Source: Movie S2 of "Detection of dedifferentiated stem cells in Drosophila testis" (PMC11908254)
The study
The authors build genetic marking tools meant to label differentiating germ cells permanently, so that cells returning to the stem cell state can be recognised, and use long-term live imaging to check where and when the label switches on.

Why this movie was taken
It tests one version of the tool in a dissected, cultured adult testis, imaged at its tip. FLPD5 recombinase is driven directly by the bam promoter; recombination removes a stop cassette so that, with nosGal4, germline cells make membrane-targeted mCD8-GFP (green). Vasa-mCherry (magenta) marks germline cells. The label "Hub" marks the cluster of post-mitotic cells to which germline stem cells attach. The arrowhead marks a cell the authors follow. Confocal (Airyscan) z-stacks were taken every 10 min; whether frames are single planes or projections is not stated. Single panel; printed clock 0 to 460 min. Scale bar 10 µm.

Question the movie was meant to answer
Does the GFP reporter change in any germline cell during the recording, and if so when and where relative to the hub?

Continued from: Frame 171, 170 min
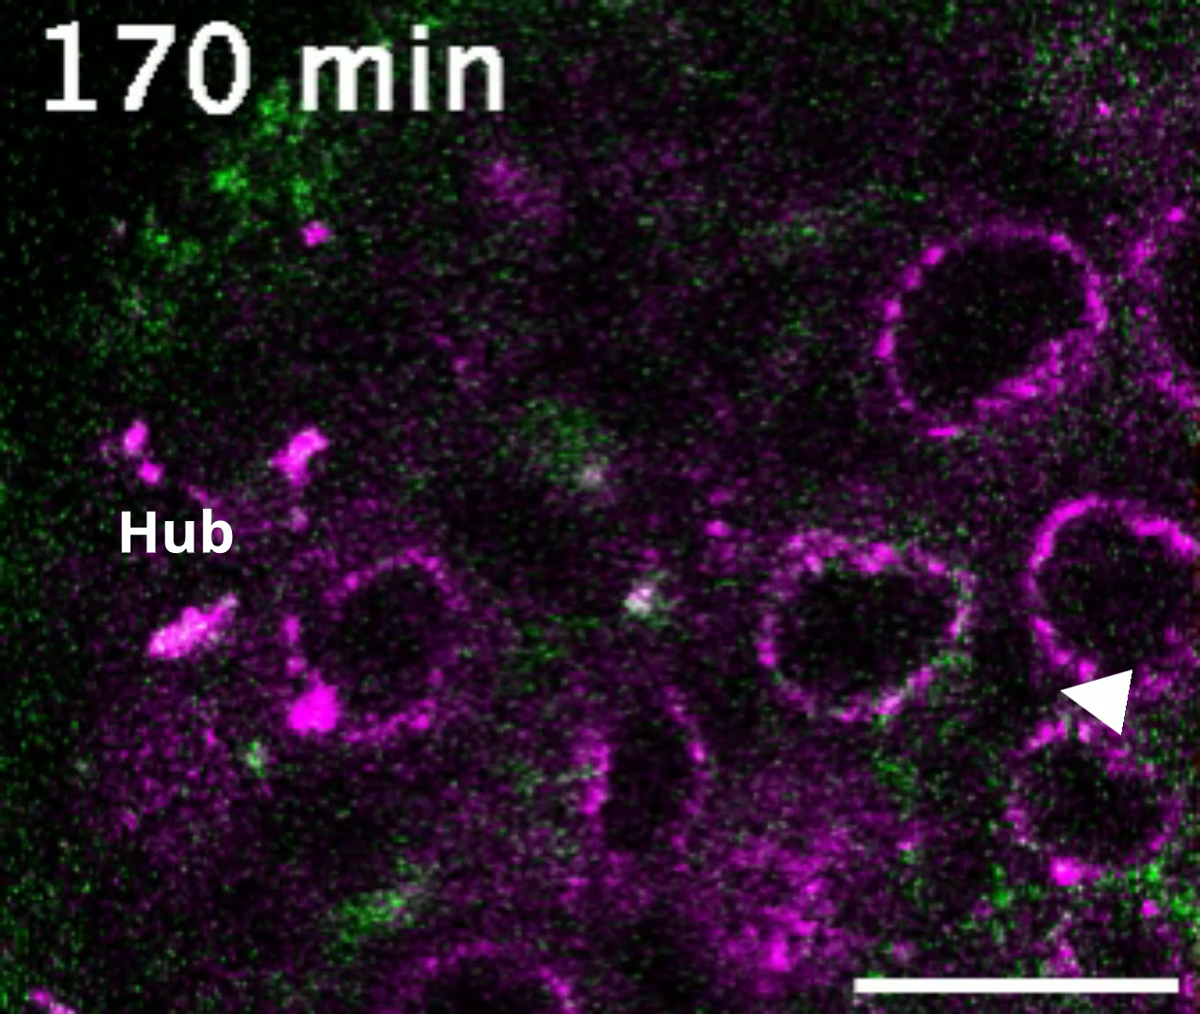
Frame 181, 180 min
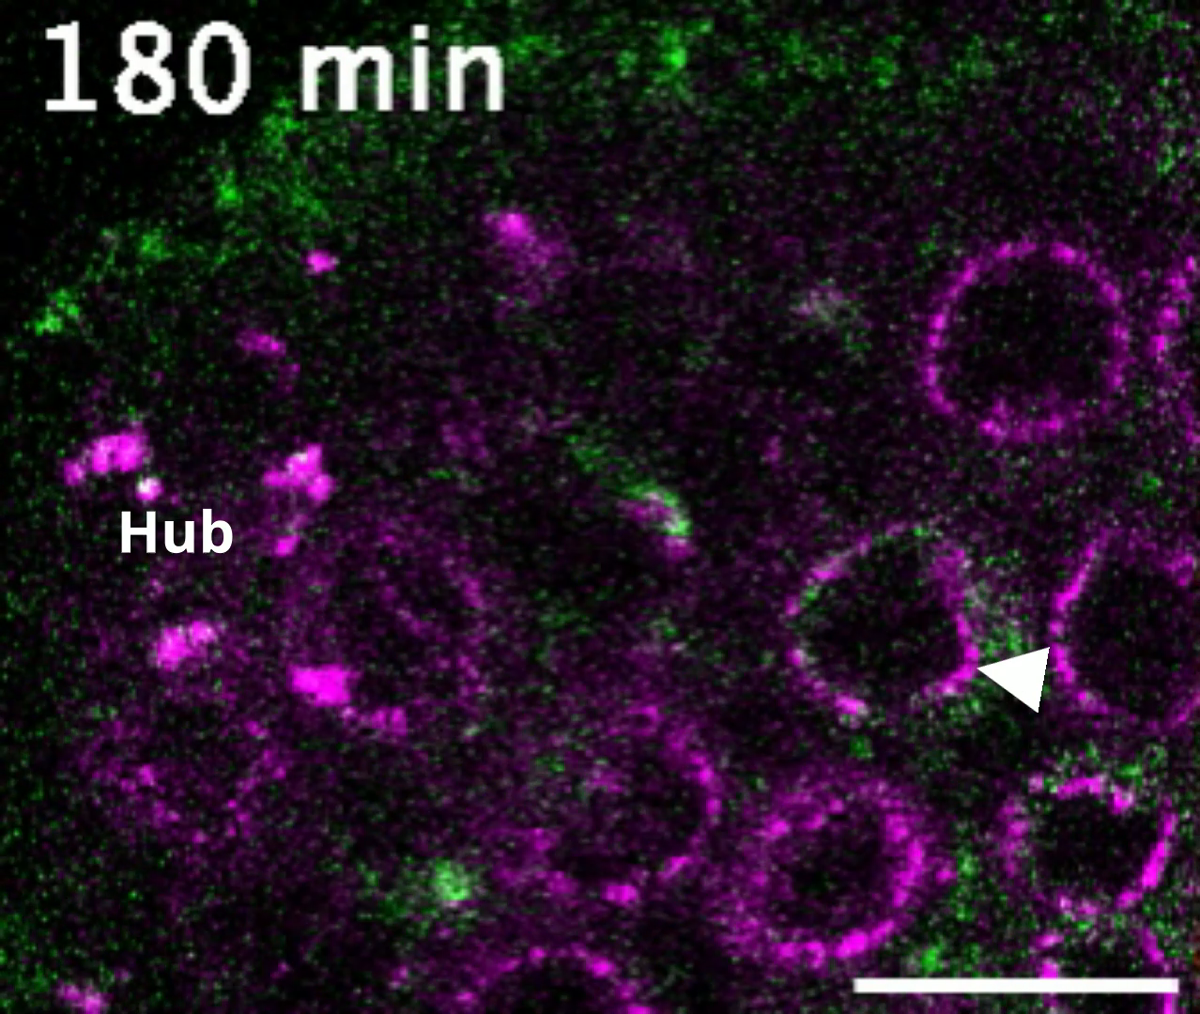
The followed germline cell keeps making its reporter, and GFP now extends beyond the nuclear rim. It still follows the Vasa-mCherry ring at about three times the level on unlabelled neighbours, and also fills the cytoplasm between this nucleus and the next germ cell on the hub-distant side. Newly made mCD8-GFP moving through the ER and Golgi would look like this before reaching the cell surface. No continuous membrane is outlined, and part of the signal in the narrow gap could belong to the neighbour or an intervening somatic cyst cell.

The smaller germ cell farther from the hub also has a GFP-positive rim, about as bright, lying on and just outside its nuage ring. The two could be cyst sisters sharing cytoplasm or cells that recombined independently. No connection is visible, and the authors call the followed cell a gonialblast, which would have no sisters yet.

The followed nucleus stays single and barely moves, with a slight dent on the signal-rich side. A neighbour's nuage ring replaces diffuse Vasa, while the hub-adjacent cell's ring fades with granules inside it, so the optical section has shifted and may itself have revealed some of this signal.

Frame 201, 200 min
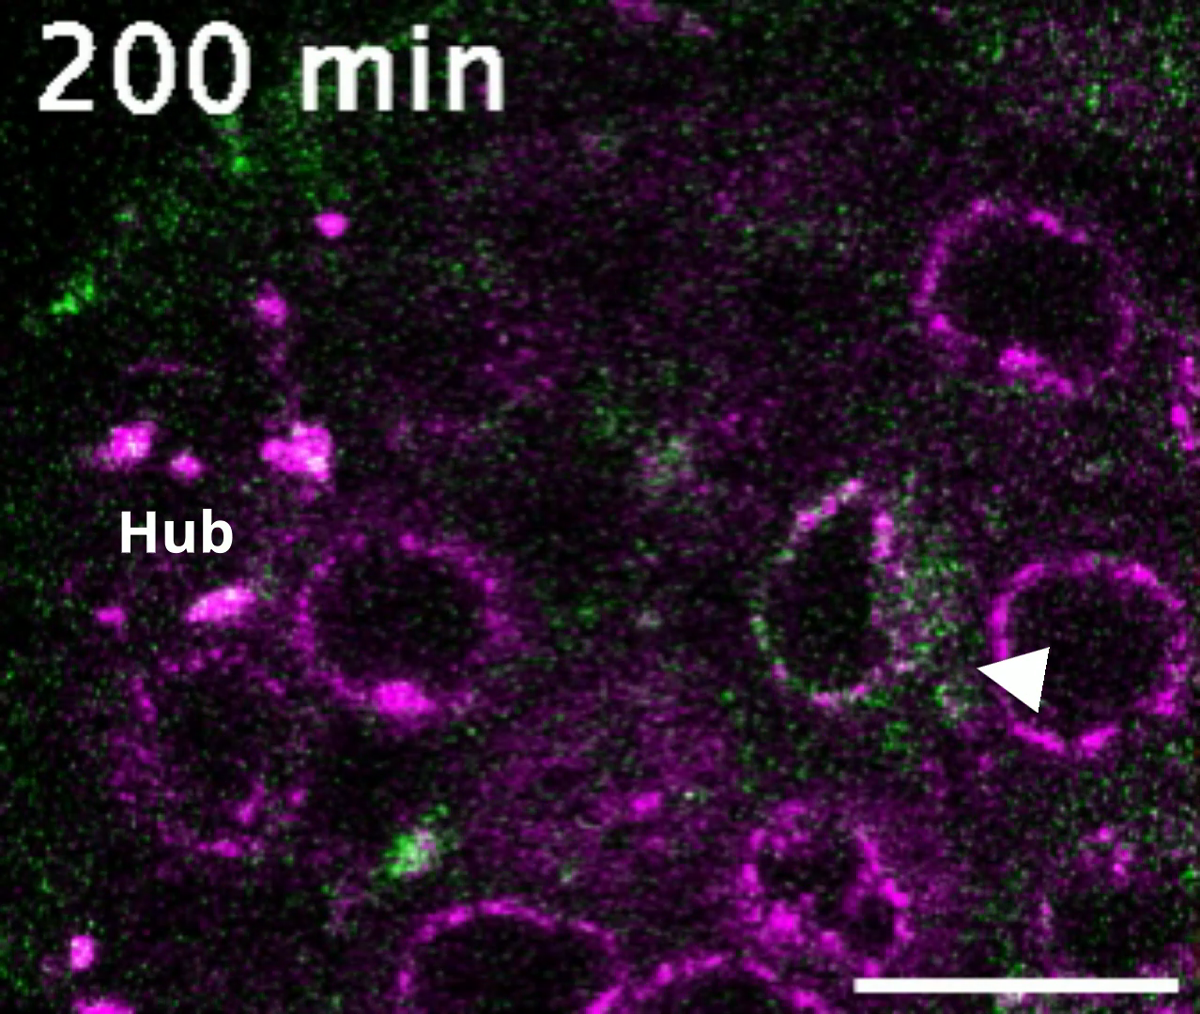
The followed germline cell accumulates reporter: by 200 min GFP on its nuclear rim is about four times the level on unlabelled nuclei, up from about three times at 190 min. Bam-driven FLPD5 has therefore very probably removed the stop cassette. GFP also fills a broader band of cytoplasm against the nucleus on the hub-distant side, whereas the neighbour across that band has a Vasa-rich ring with almost none, so the neighbour is an unlikely source. mCD8-GFP passing through the ER and Golgi would fit, but no plasma membrane is outlined, and a somatic contribution in the gap remains possible.

The nucleus goes from round to angular to D-shaped, with its flat face toward the signal. Crowded organelles could press there, though a changed section could also do this. The cell and its neighbour both shift about 2 µm toward the hub, so this is probably tissue movement. The hub-adjacent germ cell, now clearly ringed by nuage, shows no reporter. The smaller germ cell farther out still has a GFP-positive rim at 190 min before largely leaving the section, no brighter than before.

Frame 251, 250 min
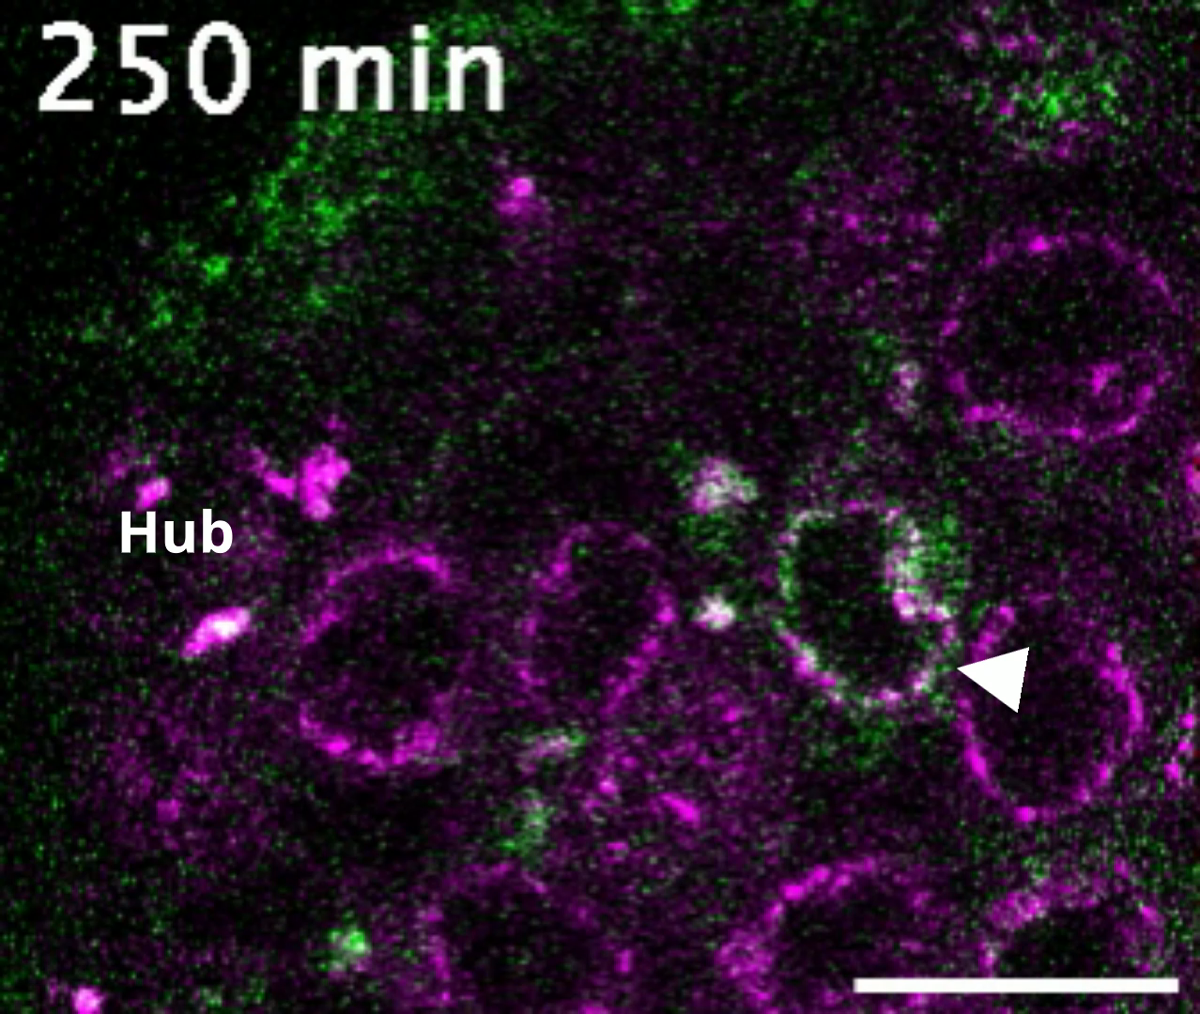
The followed germline cell strengthens its reporter: GFP traces its whole nuclear rim by 230 to 250 min and reaches about six times the level on unlabelled nuclei. Bam-driven FLPD5 must have cut out the stop cassette earlier. The neighbour's equally Vasa-rich ring stays nearly free of GFP, against a somatic or bleed-through source. mCD8-GFP is probably being made in the ER and nuclear envelope; a denser cap on the hub-distant side, where Vasa granules also cluster at 250 min, could be ER or Golgi. No plasma membrane is outlined yet. At 220 min the two signals are displaced by about 0.6 µm in the same direction on both flanks, so their finer arrangement at that moment is unreliable.

The nucleus remains single and 19 to 20 µm from the hub, giving no sign of division or return. Germ cells nearer the hub, including one newly in view, show no perinuclear GFP. The smaller germ cell farther out is back in section at 220 and 240 min with a weaker GFP rim that has not risen since 170 to 190 min, so the followed cell has now overtaken it. The compact patches between the hub-side germ cells and the followed cell remain unidentified.

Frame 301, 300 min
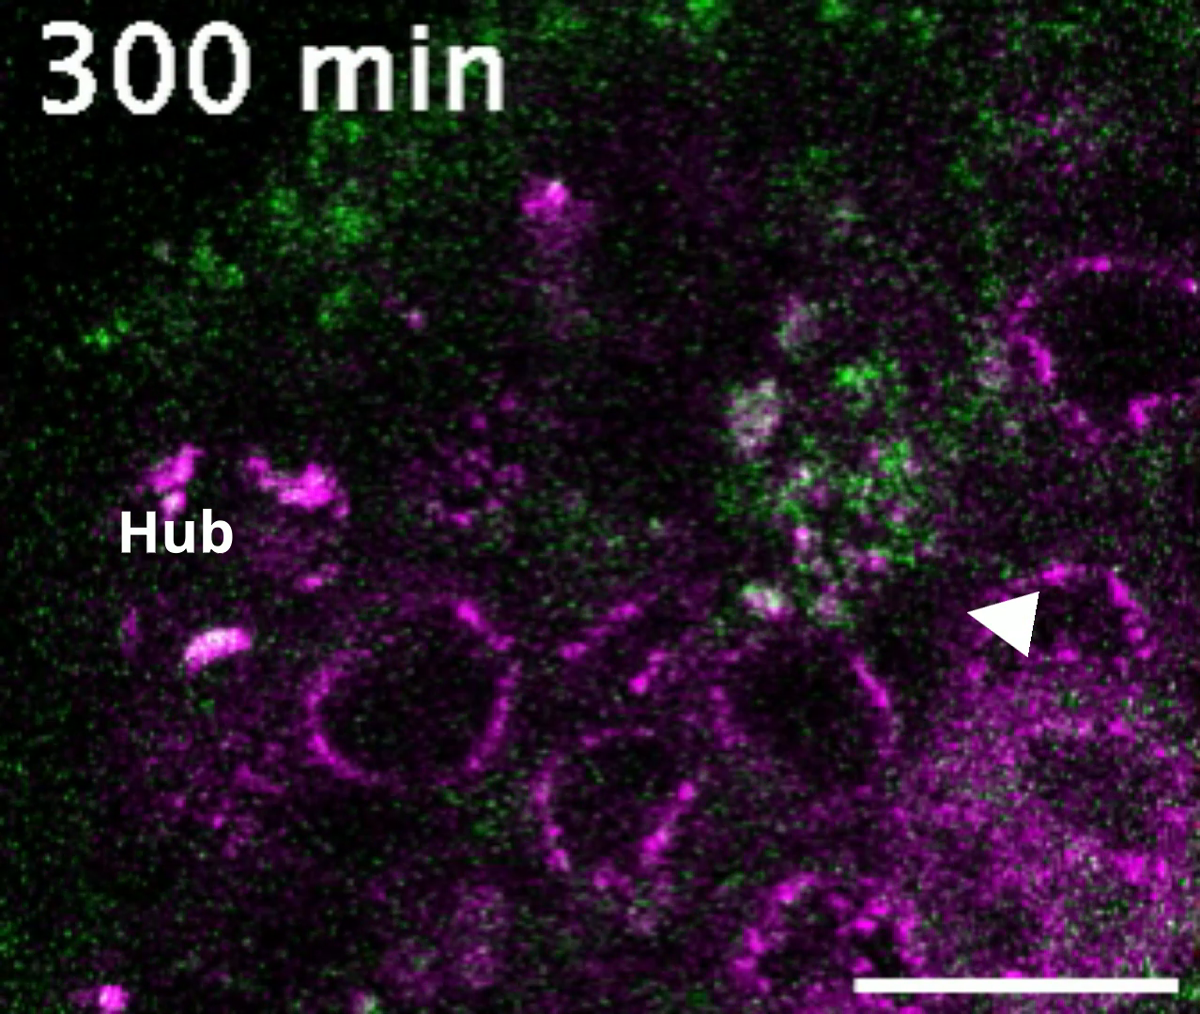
The followed germline cell keeps its reporter signal as the optical section moves off its nucleus, strengthening the case that bam-driven FLPD5 has removed its stop cassette. Its perinuclear ring breaks up at 260 min, and by 270 to 280 min mCD8-GFP forms a mottled patch dotted with Vasa granules. This patch spreads to roughly cell size by 300 min. A grazing view through nuclear envelope and ER-rich cytoplasm would look like this. Mitosis could also remove the dark nucleus, but no division is seen, and other nuclei appear, break into granules or disappear nearby. The larger patch therefore need not mean more GFP, and a plasma membrane is still not outlined.

The cell slides about 4 µm sideways, staying near 20 µm from the hub, so it shows no return. A Vasa-rich nucleus newly exposed beside it lacks perinuclear GFP. Diffuse Vasa spreads on its hub-distant side at 300 min, probably cytoplasm of other germ cells; nuage dispersal during their mitosis is possible but unproven.

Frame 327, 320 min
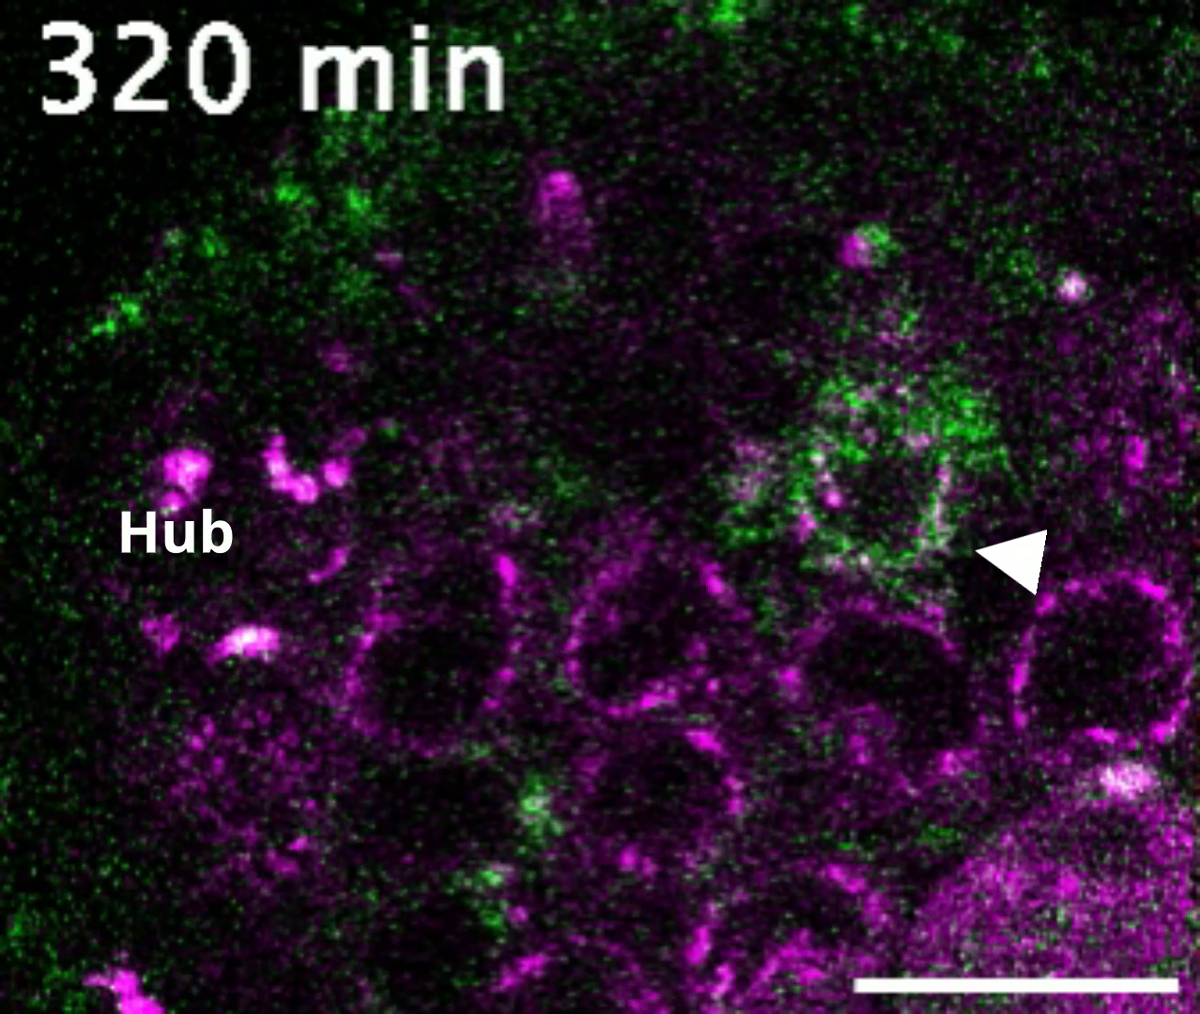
The followed germline cell keeps its reporter and is still in interphase. At 310 min its nucleus comes back as one dark centre inside an almost complete ring of mCD8-GFP and Vasa granules. This supports a grazing section over mitosis for the mottled patch at 270 to 300 min. At 320 min GFP spreads beyond the nuclear rim into a broad cytoplasmic band, mostly on the side away from the adjacent nuage-ringed cells. ER filling with new mCD8-GFP would fit, though a shifted section could also widen it, and no plasma membrane is outlined. A GFP-positive strand reaches a Vasa-bright spot at 310 min and is fainter by 320 min; its identity is unclear.

The cell stays about 20 µm from the hub, while germ cells nearer the hub show Vasa rings without perinuclear GFP, so activation remains restricted and distant.

The diffuse-Vasa domain is smooth, round-edged and without nuage rings at 310 min, then partly leaves view. Mitotic nuage dispersal, a dying cell or cytoplasm outside the nuclear plane could explain it.

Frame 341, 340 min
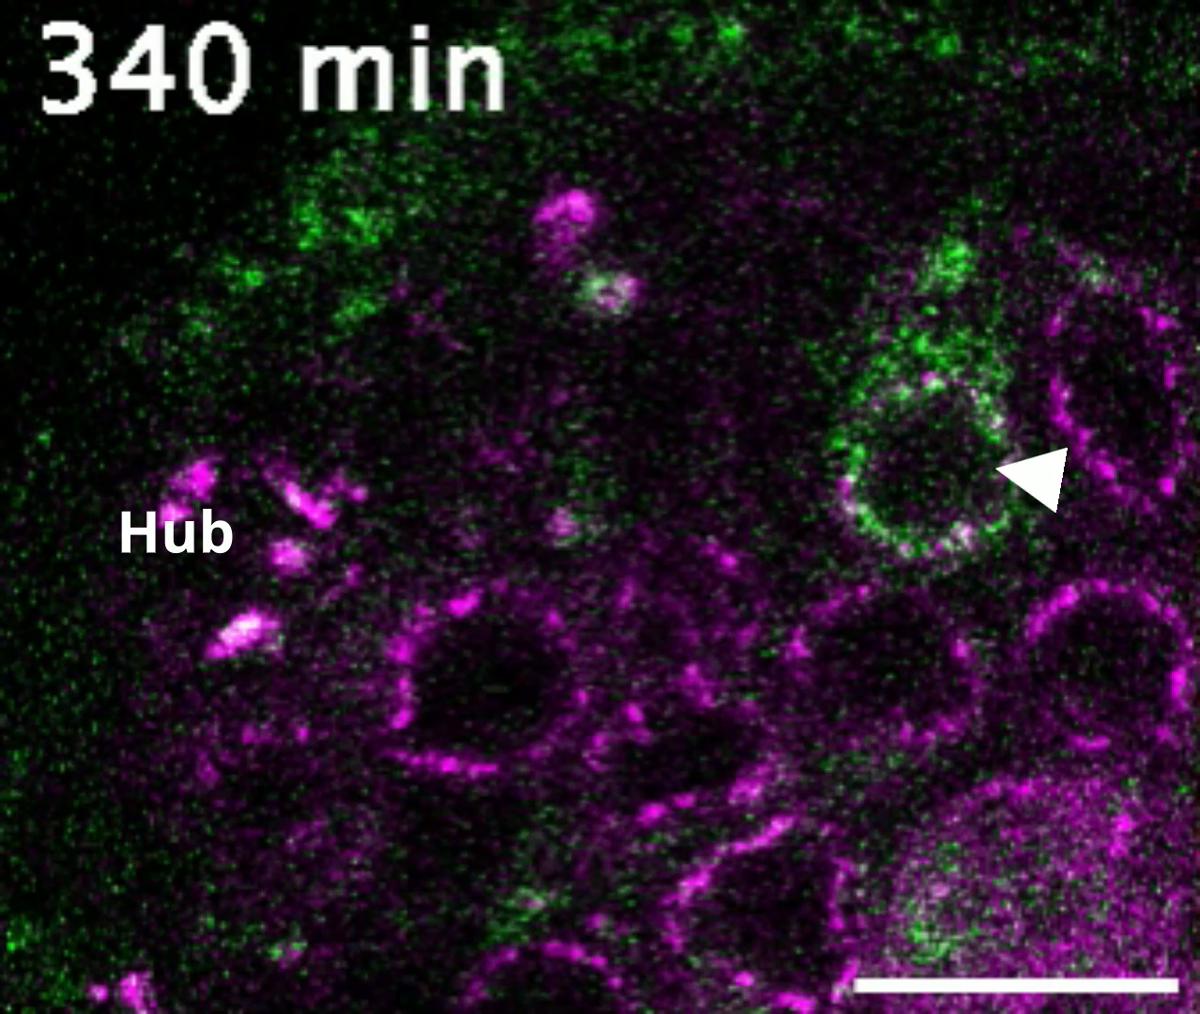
The followed germline cell keeps making its reporter in interphase: by 340 min a nearly continuous GFP ring studded with Vasa granules surrounds one dark, rounded nucleus. As in the earlier rings, this fits mCD8-GFP in the nuclear envelope and ER. More GFP fills cytoplasm toward the testis edge, with a compact focus farther out that could be Golgi or a vesicle, or could lie outside the cell. No plasma membrane is traced.

Another germ cell may be starting too. About 20 µm from the hub, beside the diffuse-Vasa domain, a Vasa-ringed nucleus carries little GFP at 330 min and a weak, broken GFP rim at 340 min, about twice background and a third as bright as the followed cell's. The germ cell nucleus newly exposed next to the followed cell has no clear perinuclear GFP.

The followed cell moves about 3 µm toward the testis edge by 330 min and returns about 2 µm by 340 min. Nearby germ cells make similar excursions while the hub barely moves, so the tissue probably shifted. The cell remains 20 to 22 µm from the hub.

The diffuse-Vasa domain fills out again, more than twice as bright as ordinary germ cell cytoplasm, with a GFP-channel patch inside it at 340 min. Its size, far larger than one nucleus, makes a single mitotic cell less likely; a dying cyst is possible but unproven.

